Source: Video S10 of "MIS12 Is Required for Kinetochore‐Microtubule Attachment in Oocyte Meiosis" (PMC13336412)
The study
The authors delete Mis12 in mouse oocytes with a conditional knockout (Mis12 flox/flox; ZP3-Cre), and film and stain the oocytes to test what MIS12 does during meiosis. In some experiments they inject mRNAs to try to restore its function.

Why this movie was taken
It shows a Mis12-deleted oocyte without any rescue mRNA, the comparison for a deleted oocyte given an H2B-Mis12 fusion mRNA in the next movie. Single panel, one live oocyte maturing in culture after washout of IBMX, which holds oocytes before meiotic resumption. EGFP-MAP4 labels microtubules (green) and H2B-mCherry labels chromosomes (magenta). Confocal imaging, 15 z-slices 3 µm apart, one time point about every 10 min. The printed clock (h:min:s) runs from about 0:10 to 14:52. The bar in the frames is unlabelled; the matching figure gives 20 µm.

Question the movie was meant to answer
How do the spindle and chromosomes behave over time in an oocyte lacking MIS12?

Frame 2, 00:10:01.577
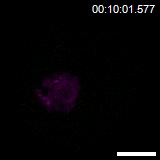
This is a fully grown mouse oocyte still held in prophase I, its chromatin enclosed in the germinal vesicle. H2B-mCherry fills a rounded nucleus roughly 20 µm across, diffuse with a few brighter patches and a fainter ring around a dark centre, probably chromatin around the nucleolus. No individual condensed bivalents can be made out, and EGFP-MAP4 shows only faint speckle, so no spindle has formed. The nucleus appears to lie off-centre in the faintly outlined cytoplasm.

IBMX kept cAMP high and CDK1 inactive. In normal mouse oocytes its washout lets CDK1 rise, the nuclear envelope breaks down within an hour or two, and microtubules grow from acentriolar organizing centres and around chromosomes. These sort into a bipolar spindle over several hours, bivalents align, the spindle moves to the cortex, and homologues separate as a polar body is extruded, typically 8 to 11 hours after release.

MIS12 belongs to the kinetochore complex that joins the centromere-bound inner layer to NDC80, which grips microtubules. In mouse oocytes, NDC80 also helps spindles become bipolar by recruiting PRC1. Losing MIS12 could therefore disturb alignment, spindle shape, checkpoint signalling or division. At this stage there is nothing for kinetochores to attach to, so the deletion has yet to be tested.

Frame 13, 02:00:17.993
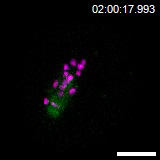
The oocyte has resumed meiosis, so losing MIS12 does not block CDK1 activation. The diffuse nuclear H2B-mCherry gives way to bright condensing threads between about 0:30 and 0:50, placing nuclear envelope breakdown probably in that window. The chromatin contracts into a ball, which resolves into separate compact bivalents by 1:20.

Microtubules start at one side: a faint EGFP-MAP4 patch appears against an indented side of the nucleus at 0:30, is clear by 0:40 while the chromatin is still threads, and keeps growing beside the contracted chromatin. This timing suggests a dominant cluster of acentriolar organizing centres already docked at the nucleus. From 1:20 the chromosome mass lengthens away from it, and by 2:00 bivalents are strung over roughly 30 µm, with microtubules thinning out among them. Growing microtubules and motors on chromosome arms could push them outward, which needs no kinetochore grip.

In normal oocytes, microtubules soon form a ball with chromosomes around it. The drawn-out array here probably follows from the single off-centre microtubule source rather than from lost MIS12: a deleted oocyte given H2B-Mis12 strings its bivalents out in much the same way. Alignment is not expected this early.

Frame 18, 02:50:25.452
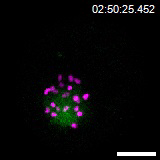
The microtubules are now assembling into a broad, rounded mass, and the stretched string of bivalents is being gathered around it. EGFP-MAP4 spreads from a patch at one end, about 10 µm across, into a ball roughly 20 µm wide. The chromosome array shortens slightly and widens to about 23 µm, mostly after 2:20. Many bivalents now ring the ball and a few overlap it, though these may sit above or below it. Several still lie beyond its sparse side, so the lopsidedness persists. Some of the shortening could be the array tilting in depth.

Growing microtubules probably reach the outlying bivalents and hold them sideways, through kinetochore motors or chromosome arms, without needing MIS12-NDC80 end-on grip. Normal oocytes also pass through a ball ringed by chromosomes, so this arrangement is not in itself abnormal. No poles or equatorial belt have formed; bipolarity and alignment remain the informative tests.

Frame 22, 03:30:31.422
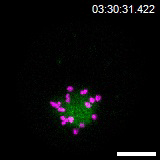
The microtubule ball has now captured nearly the whole chromosome set, and the earlier lopsidedness is largely gone. EGFP-MAP4 evens out into a mass about 20 µm wide, while the straggling bivalents on its sparse side close in on it, mostly after 3:00. Several bivalents that overlay the ball, briefly lined up in a row around 3:10, cluster and end up near its rim by 3:30, clearing the centre.

Bivalents are probably being carried outward along microtubules by chromosome-arm motors, which would not require MIS12. Some sit in short radial files, with the outermost just beyond the dense microtubules, so they are gathered but loosely held.

In normal oocytes, bivalents form a belt around the young spindle about three hours after envelope breakdown, close to this stage. An empty-centred ring could be such a belt viewed down the spindle axis, or chromosomes pushed around an apolar ball. No two poles are visible, so bipolarity remains unresolved, and nothing here is yet clearly abnormal.

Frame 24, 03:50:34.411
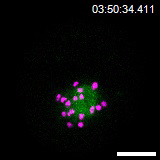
The bivalents keep reshuffling around a microtubule ball that has not changed its basic form, so the oocyte is still in the apolar-looking stage about three hours after envelope breakdown. The EGFP-MAP4 mass stays compact, with no two poles, and the chromosome array still spans roughly 25 µm, so it is neither tightening into a belt nor dispersing further.

Within that array, bivalents regroup every ten minutes. The clusters at 3:30 loosen, and by 3:50 several bivalents lie in radial files of three on opposite sides, their outermost members beyond the dense microtubules. Others lie over the ball again, so the clearing of its centre noted earlier was not a lasting step toward a belt.

This restlessness suggests weak, changeable lateral contacts, with arm motors pushing outward and little to hold bivalents in place. Missing MIS12-NDC80 grip would fit, but normal oocytes also lack stable end-on attachments this early. Tilt or rotation of the array could account for some of the rearrangement.

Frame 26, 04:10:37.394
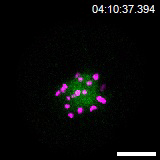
The oocyte is still holding its bivalents around an apparently apolar microtubule ball, now roughly three and a half hours after envelope breakdown. EGFP-MAP4 remains compact and broad, with no paired poles. Normal mouse oocytes establish a stable bipolar spindle at 3.4 ± 1.3 hours (PMC7253481), so a delay is becoming plausible but is not yet established.

More bivalents now sit along the rim as the radial files break up: on one side, two bivalents draw together while a third ends up separately at the edge of the microtubules. A few still overlie the middle, and the array remains about 25 µm across, so this is not belt formation. Lateral contacts and arm motors could probably sustain this rearrangement without end-on grip.

The whole assembly also shifts about 5 µm, bringing its middle close to the oocyte centre. The oocyte outline stays put meanwhile, so this is movement within the cell and not drift. Chromosomes and microtubules move together, as cytoplasmic actin forces would produce; rolling of the oocyte in depth remains possible.

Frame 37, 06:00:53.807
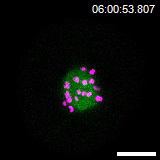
The oocyte is building a larger, denser microtubule mass but still not organizing its bivalents around an equator. EGFP-MAP4 brightens and gains a sharper edge, mainly from about 5:20, suggesting more polymerized or bundled microtubules. The outlying bivalents close in, first on one side by 4:50 and then on another by 5:20, narrowing the array from about 26 to 21 µm across. Lateral contacts probably suffice for this capture.

By 6:00 the mass is slightly longer than wide, roughly 22 by 18 µm, with bivalent-poor caps toward opposite ends. This may be the start of polarity, but neither end is focused. Bivalents remain scattered along its flanks and over its face.

More than five hours after envelope breakdown, normal oocytes usually have a bipolar spindle with bivalents gathering near its equator, so a delay in bipolarity and alignment now looks likely. Weak end-on grip and reduced NDC80–PRC1 recruitment would fit. A tilted spindle could hide some order, though bivalents spread along the mass's length argue against a simple end-on view.

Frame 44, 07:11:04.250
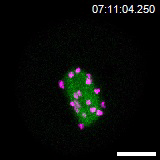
The oocyte has now turned its microtubule mass into an elongated, bipolar-shaped spindle about six and a half hours after envelope breakdown, but its bivalents are not aligning. The EGFP-MAP4 mass stretches fairly steadily from about 22 to 30 µm while narrowing from 18 to about 15 µm, with broad, unfocused ends. Kinesin-5 sliding of antiparallel microtubules probably drives this extension. MIS12 loss therefore appears to delay elongation rather than prevent it.

Bivalents spread along with the spindle. Several move to one end by 6:40 and stay there, while another remains beside the opposite tip, so the bivalent-poor caps noted at 6:00 were temporary. A file along one flank persists for about half an hour, then loosens. With the long axis now in view, an end-on perspective cannot explain this scatter. Chromosomes ride along the flanks without gathering at the equator, as expected if lateral contacts persist but MIS12–NDC80 end-on grip, which would balance pulls toward the two poles, is missing.

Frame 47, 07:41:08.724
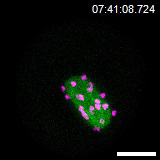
The spindle has all but stopped lengthening, at about 31 by 15 µm with broad, unfocused ends, and the oocyte is now carrying it toward the cortex with its bivalents still unaligned. Roughly seven hours after envelope breakdown, normal bivalents would usually be close to a metaphase plate. About half the chromosome signal now lies over the middle third, but its spread along the axis is about four times that of a control oocyte's plate.

Around 7:30 several bivalents form a row across the spindle, but it lies nearer one pole and loosens within ten minutes, its outermost member still off the spindle edge. Meanwhile, a trio near the opposite end splits and one bivalent apparently ends up at the tip. Bivalents therefore occupy both ends, suggesting that pulls toward the poles are not being balanced. A flank file draws out along the spindle axis, as sideways microtubule contact could produce.

One bivalent remains ring-shaped, consistent with homologues still joined by crossovers, and there is no sign of anaphase. The whole spindle turns about 15–20° with its chromosomes while its leading pole closes from about 13 to 8 µm from the oocyte edge. Cytoplasmic actin forces probably drive this migration, which evidently does not wait for alignment.

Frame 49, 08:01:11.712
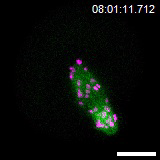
The oocyte now appears to enter anaphase I without ever having aligned its bivalents. By 7:51 many bivalents look looser and more stretched, though one near a pole is still ring-shaped. By 8:01 they have given way to more numerous, smaller H2B-mCherry bodies, in two unequally packed groups with a sparser zone between. APC/C has probably activated separase, which cuts arm cohesin and frees homologues; whether partners went to opposite poles cannot be traced.

The spindle lengthens from about 31 to over 40 µm, mostly after 7:51, and narrows at mid-length, consistent with anaphase sliding. Tilt could add to the length but would not explain the extra bodies. EGFP-MAP4 concentrates around the denser group, whose pole nears the cortex; no polar body is visible yet.

This comes just over seven hours after envelope breakdown, so misalignment did not cause a prolonged arrest. Reduced NDC80 at kinetochores probably weakens checkpoint signalling.

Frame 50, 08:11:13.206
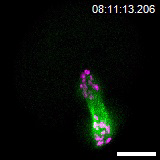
The oocyte is now clearly in anaphase I, sorting its loose chromosomes into two groups as the first polar body bulges out. The scattered mid-spindle chromosomes have moved poleward, widening the sparse zone into a nearly chromosome-free gap of about 8–9 µm. The spindle stays roughly 40 µm long, so its elongation cannot account for this clearing. Lateral transport, perhaps by dynein, or expanding midzone bundles could probably move chromosomes without MIS12–NDC80 end-on grip.

Segregation remains untidy: instead of two tight plates, each group is strung over roughly 15 µm, some chromosomes already at the tips and one small cluster trailing at the gap. The even distribution of homologues is therefore doubtful, though they cannot be traced.

EGFP-MAP4 brightens along the midzone and cortical half, suggesting central-spindle bundling, while the inner half narrows and dims. The spindle also shifts about 5–7 µm outward, carrying its whole cortical half into a wide lobe beyond the oocyte's former edge. Unbound EGFP-MAP4 fills this lobe and shows it indented where it joins the oocyte, so furrowing has probably begun, before the midzone microtubules are visibly pinched.

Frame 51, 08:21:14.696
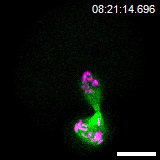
The oocyte is now in cytokinesis, dividing its chromosomes between itself and a forming first polar body. EGFP-MAP4 microtubules that spanned the midzone as a broad band are pinched to a neck about 2 µm wide, with a notch cutting in mainly from one side. The membrane is unlabelled, but an actomyosin furrow, probably driven by midzone RhoA signalling, best explains this. Beyond the neck, the spindle half splays into a bright fan, and its chromosomes spread into clusters over about 15 µm, perhaps as the polar body rounds up.

The inner group shortens from about 14 to 11 µm, while total spindle length barely changes. No H2B-mCherry signal crosses the neck, though one rod-shaped chromosome lags within the fan's dense microtubules on the polar-body side.

Division machinery therefore works without MIS12 or prior alignment. What looks compromised is chromosome order; whether homologues were shared equally cannot be counted here.

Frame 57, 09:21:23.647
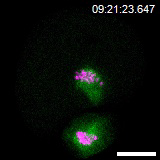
The oocyte has completed polar body extrusion and appears to be moving directly toward meiosis II. By 8:31 the EGFP-MAP4 neck is broken by a dark gap, probably dense midbody overlap that excludes MAP4. The bridge thins until 9:11 and has vanished by 9:21, though abscission cannot be confirmed without a membrane label.

The polar body's lagging chromosome rejoins its set by about 8:41, and the separate clusters coalesce over the next 20 minutes. At about 26 by 23 µm the polar body looks large, probably because the spindle divided with its inner pole deep in the cytoplasm.

The oocyte's own chromosomes first compact into a ball about 8 µm wide by 8:51, then loosen into a band of small bodies about 14 µm wide, with one outlier. They stay condensed, and microtubules now flank both sides while the old midzone cone fades. Rising CDK1 activity probably drives this reassembly around chromatin; no bipolar meiosis II spindle is established yet.

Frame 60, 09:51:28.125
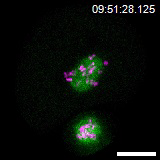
The oocyte has gone straight into meiosis II, building a new spindle around chromosomes that stay condensed. The old midzone cone is gone by 9:31, leaving a rounded EGFP-MAP4 mass that elongates to about 20 by 14 µm by 9:51. Its ends are broad and unfocused, so it is spindle-shaped, but bipolarity is not proven. CDK1 reactivation probably drives this assembly, which evidently does not require MIS12.

The chromosome band breaks up as the microtubules grow, spreading from about 14 to 23 µm. Separate rods and small bodies, probably sister pairs, lie over the mass and along its flanks, and by 9:51 a few sit just beyond its edge. As in meiosis I, this suggests outward pushing on arms with little end-on restraint, although alignment need not be complete this soon.

The polar body's chromosomes also open into a C-shape, then regroup inside a tighter, brighter microtubule ball, so its cytoplasm probably still supports M-phase assembly.

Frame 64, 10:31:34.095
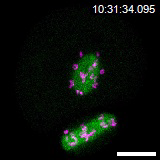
The polar body now shows a long spindle of its own, which strengthens the view that its cytoplasm still supports M-phase. The rounded EGFP-MAP4 mass lengthens steadily from 10:01, reaching about 32 by 10 µm. That is longer than the polar body was wide at 9:21, and the faint EGFP-MAP4 haze around it shrinks, so the spindle probably fills or stretches this small cell. Kinesin-5 sliding could drive the extension, but the axis also turns during these frames, so part of the gain may be a spindle swinging into view from end-on. The packed chromosomes come apart into groups near both ends and in the middle; with no plate beforehand and a cluster still central, this looks more like scatter than orderly anaphase.

The oocyte's meiosis II spindle holds at about 22 µm with broad ends. Its chromosomes shift toward the flanks and ends, several beyond the microtubule edge, with others still over its face. Two look ring-shaped, perhaps curled sister arms or unseparated homologues. Both compartments thus build spindles yet fail to align chromosomes, as weak end-on grip predicts.

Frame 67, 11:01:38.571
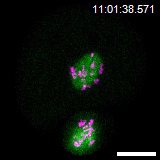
The polar body's long spindle appears to be turning out of side view, while the oocyte's own spindle holds steady. Its EGFP-MAP4 array looks about 32 µm long at 10:31 and 24 µm at 10:41, then becomes a rounded mass about 20 by 16 µm with a broader haze around it by 10:51. The axis swings about 25° and then roughly 50° between these frames, so the spindle is clearly rotating and foreshortening probably explains much of the change. The haze would then be polar-body cytoplasm no longer covered by the spindle. Some real shortening is possible, because the mass also looks wider. The chromosomes overlap in an irregular array about 15 µm long, still condensed, so their earlier spread was not a completed anaphase.

The oocyte's meiosis II spindle remains about 21 by 15 µm and broad-ended. Outlying chromosomes move in from beyond its edge, and several gather into short files on the flanks, some roughly parallel to the spindle axis. Lateral microtubule contacts could probably do this. Chromosomes still occupy both ends, so recapture has not produced a metaphase plate.

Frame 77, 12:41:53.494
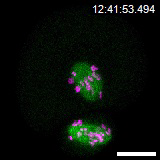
The oocyte is probably settling into metaphase II arrest, which is normally imposed by EMI2 blocking APC/C rather than by attached kinetochores (PMC1794241). About four hours after cytokinesis, its EGFP-MAP4 spindle remains roughly 21 by 14 µm and broad-ended, with no anaphase, although its axis gradually swings by about 50°. Its centre stays about 16–19 µm inside the surface facing the polar body, whereas normal meiosis II spindles settle against the cortex; division with the inner pole so deep may have left it there. Its chromosomes largely leave the pole caps, but they never form a tight plate: a loose oblique band at 11:21 soon breaks up. At 12:41 they still spread along much of the spindle, with several beyond its flanks. Lateral motor transport could gather them this far, while weak end-on grip would leave them unaligned.

The polar body keeps its chromosomes condensed on a spindle that repeatedly changes orientation. It looks about 23–27 µm long at 11:31–11:51, round and about 12–16 µm across at 12:11, then 22 µm long ten minutes later. Tumbling into an end-on view best explains this rapid reversal.

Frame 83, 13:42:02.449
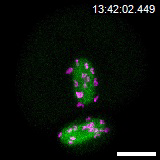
The oocyte remains in M phase with a meiosis II spindle, but it is losing what little chromosome gathering it had. Chromosomes that clustered over mid-spindle until about 13:11 spread along its length. One reaches the tip nearest the polar body by 13:01, and by 13:42 both ends carry chromosomes, with one well off the flank. The EGFP-MAP4 spindle lengthens and narrows modestly, from about 21 by 14 to 24 by 12 µm. Tilt could account for some of that, but not for the new occupancy of both ends. The clearing of the pole caps noted at 12:41 was therefore temporary. No two separated groups form, so this is not anaphase. Sliding along lateral contacts, unbalanced without MIS12–NDC80 end-on grip, is the probable cause.

The polar body's spindle turns round at 12:51, long at 13:11, shorter at 13:21 and about 26 µm long by 13:42. These repeated reversals strengthen the tumbling explanation; its chromosomes stay condensed and scattered.

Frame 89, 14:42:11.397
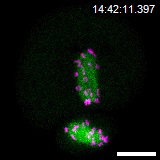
The oocyte remains in meiosis II M phase more than six hours after cytokinesis, and its chromosomes drift farther toward the poles instead of aligning. Several gather at the end nearest the polar body from about 14:02. By 14:12 a gap of roughly 6–9 µm separates them from the rest, which stay strung along the other half. This resembles segregation, but the gap fills again by 14:42 as chromosomes reoccupy the flank and the polar cluster loosens, so it is not anaphase. Minus-end-directed motors such as dynein probably draw laterally held chromosomes poleward, without MIS12–NDC80 end-on grip to balance them.

The EGFP-MAP4 spindle lengthens slightly, from about 24 to 27 µm, keeping broad ends. Lost tension between sisters, with no end-on grip to resist sliding, could let it stretch, though tilt may contribute. Missing kinetochore PRC1 is a weaker explanation, because NDC80-deleted oocytes often build stable bipolar spindles in meiosis II, where PRC1 is abundant in the cytoplasm, yet still misalign their chromosomes (PMC7253481).

The polar body's spindle keeps tumbling: it looks about 27 µm long at 14:12, foreshortens by 14:32, then points a different way, with its chromosomes still condensed and scattered.

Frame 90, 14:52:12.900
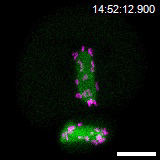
The oocyte ends the movie still in meiosis II M phase, with chromosomes at both spindle ends and no metaphase plate. Over these ten minutes, three chromosome bodies come to cap the end deeper in the oocyte, while a compact cluster stays at the end nearest the polar body. Others remain strung along the flanks and a few lie mid-spindle, so this is continued poleward drift rather than anaphase. The EGFP-MAP4 spindle, about 27–29 by 9–10 µm, is at most marginally longer and slimmer. Dynein-like pulling on lateral contacts, with no end-on grip to oppose it, probably sustains the scatter.

The polar body's spindle turns about 20°, and its chromosomes sit mostly toward its two ends, unevenly, with several between.

Overall, this MIS12-deleted oocyte built spindles and divided once, but never aligned its chromosomes in either meiosis. Attributing that specifically to MIS12 loss depends on the rescue comparison; attachments and chromosome numbers were not measured here.

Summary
Meiotic chromosomes normally align when kinetochores grip microtubule ends from both poles and those pulls balance. MIS12 supports that grip by linking centromeres to NDC80. This deleted oocyte left prophase I between about 0:30 and 0:50 and condensed its chromatin into separate bivalents. Its microtubules grew from one side of the nucleus, visible by 0:40, and gathered the bivalents around an apolar ball by 3:30. This ball persisted past 4:10 and elongated into a broad-ended spindle between 6:00 and 7:11, later than is usual in normal oocytes. Bivalents never formed a plate, yet the spindle migrated toward the cortex. Anaphase I appeared to begin around 8:01; by 8:11 two loose groups had separated and the polar body was bulging out, and by 8:21 the midzone was pinched, giving a large polar body. The oocyte then built a meiosis II spindle, well inside the cortex, without visibly decondensing its chromosomes. Until 14:52 it stayed in M phase while chromosomes scattered and drifted toward both ends. Lateral microtubule contacts and motors on chromosome arms probably moved chromosomes throughout, but the movie shows neither directly.

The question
The movie answers the descriptive question clearly for this oocyte. The spindle forms slowly, with unfocused ends, and supports one division; chromosomes are captured but do not align in either meiosis. The best evidence is 4:10 (bivalents around an apolar ball), 7:11–7:41 (bivalents along an elongated spindle), 8:01–8:21 (untidy anaphase and cytokinesis) and 10:31–14:52 (scattered meiosis II chromosomes). The paper's other movies help with cause. A control oocyte's spindle was already elongated at 2:40 and its plate tight by 6:00, with an axial spread of about 2 µm; here it was about 8 µm. The deleted oocyte given H2B-Mis12 gathered some 75–80% of its chromosome signal over the middle third of the spindle by 7:00–8:30, an axial spread of about 4 µm, although its spindle also stayed round past 6:30. So alignment improves with H2B-Mis12, but earlier elongation does not in that example. These are single oocytes; this same oocyte also serves as the paper's first Mis12-deleted example, so the two movies are not independent. End-on attachment, checkpoint activity, chromosome counts and homologue partition are not measured.

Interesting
First, anaphase I began just over seven hours after envelope breakdown despite scattered bivalents, at 8:01 against about 10:31 in the control, and chromosomes then cleared the midzone within about ten minutes. NDC80-deleted oocytes also enter aberrant anaphase with checkpoint defects (PMC7253481), so the checkpoint may be weak here, and lateral motors may separate chromosomes without end-on grip. The timing is clear; the mechanism is a guess. Imaging MAD2 and securin, inhibiting MPS1, and acutely inhibiting dynein at anaphase would test this.

Second, the spindle did eventually elongate and hold for over an hour before anaphase I, whereas none of 58 NDC80-deleted oocytes made a stable bipolar meiosis I spindle (PMC7253481). Some NDC80 may remain at kinetochores without MIS12. The elongation is clear, the explanation only plausible. Staining NDC80 and PRC1 at kinetochores would test it.

Third, the meiosis II spindle changed from about 21 by 15 µm at 11:01 to 27–29 by 9–10 µm at 14:52 as chromosomes drifted poleward, while the polar body's spindle, up to about 32 µm long in view, kept tumbling with condensed chromosomes. Unrestrained kinesin-5 sliding could stretch the oocyte's spindle; bipolarity itself does not need NDC80 in meiosis II (PMC7253481). I am moderately sure of the change, since tilt may contribute. Three-dimensional measurement and kinesin-5 inhibition would test it.

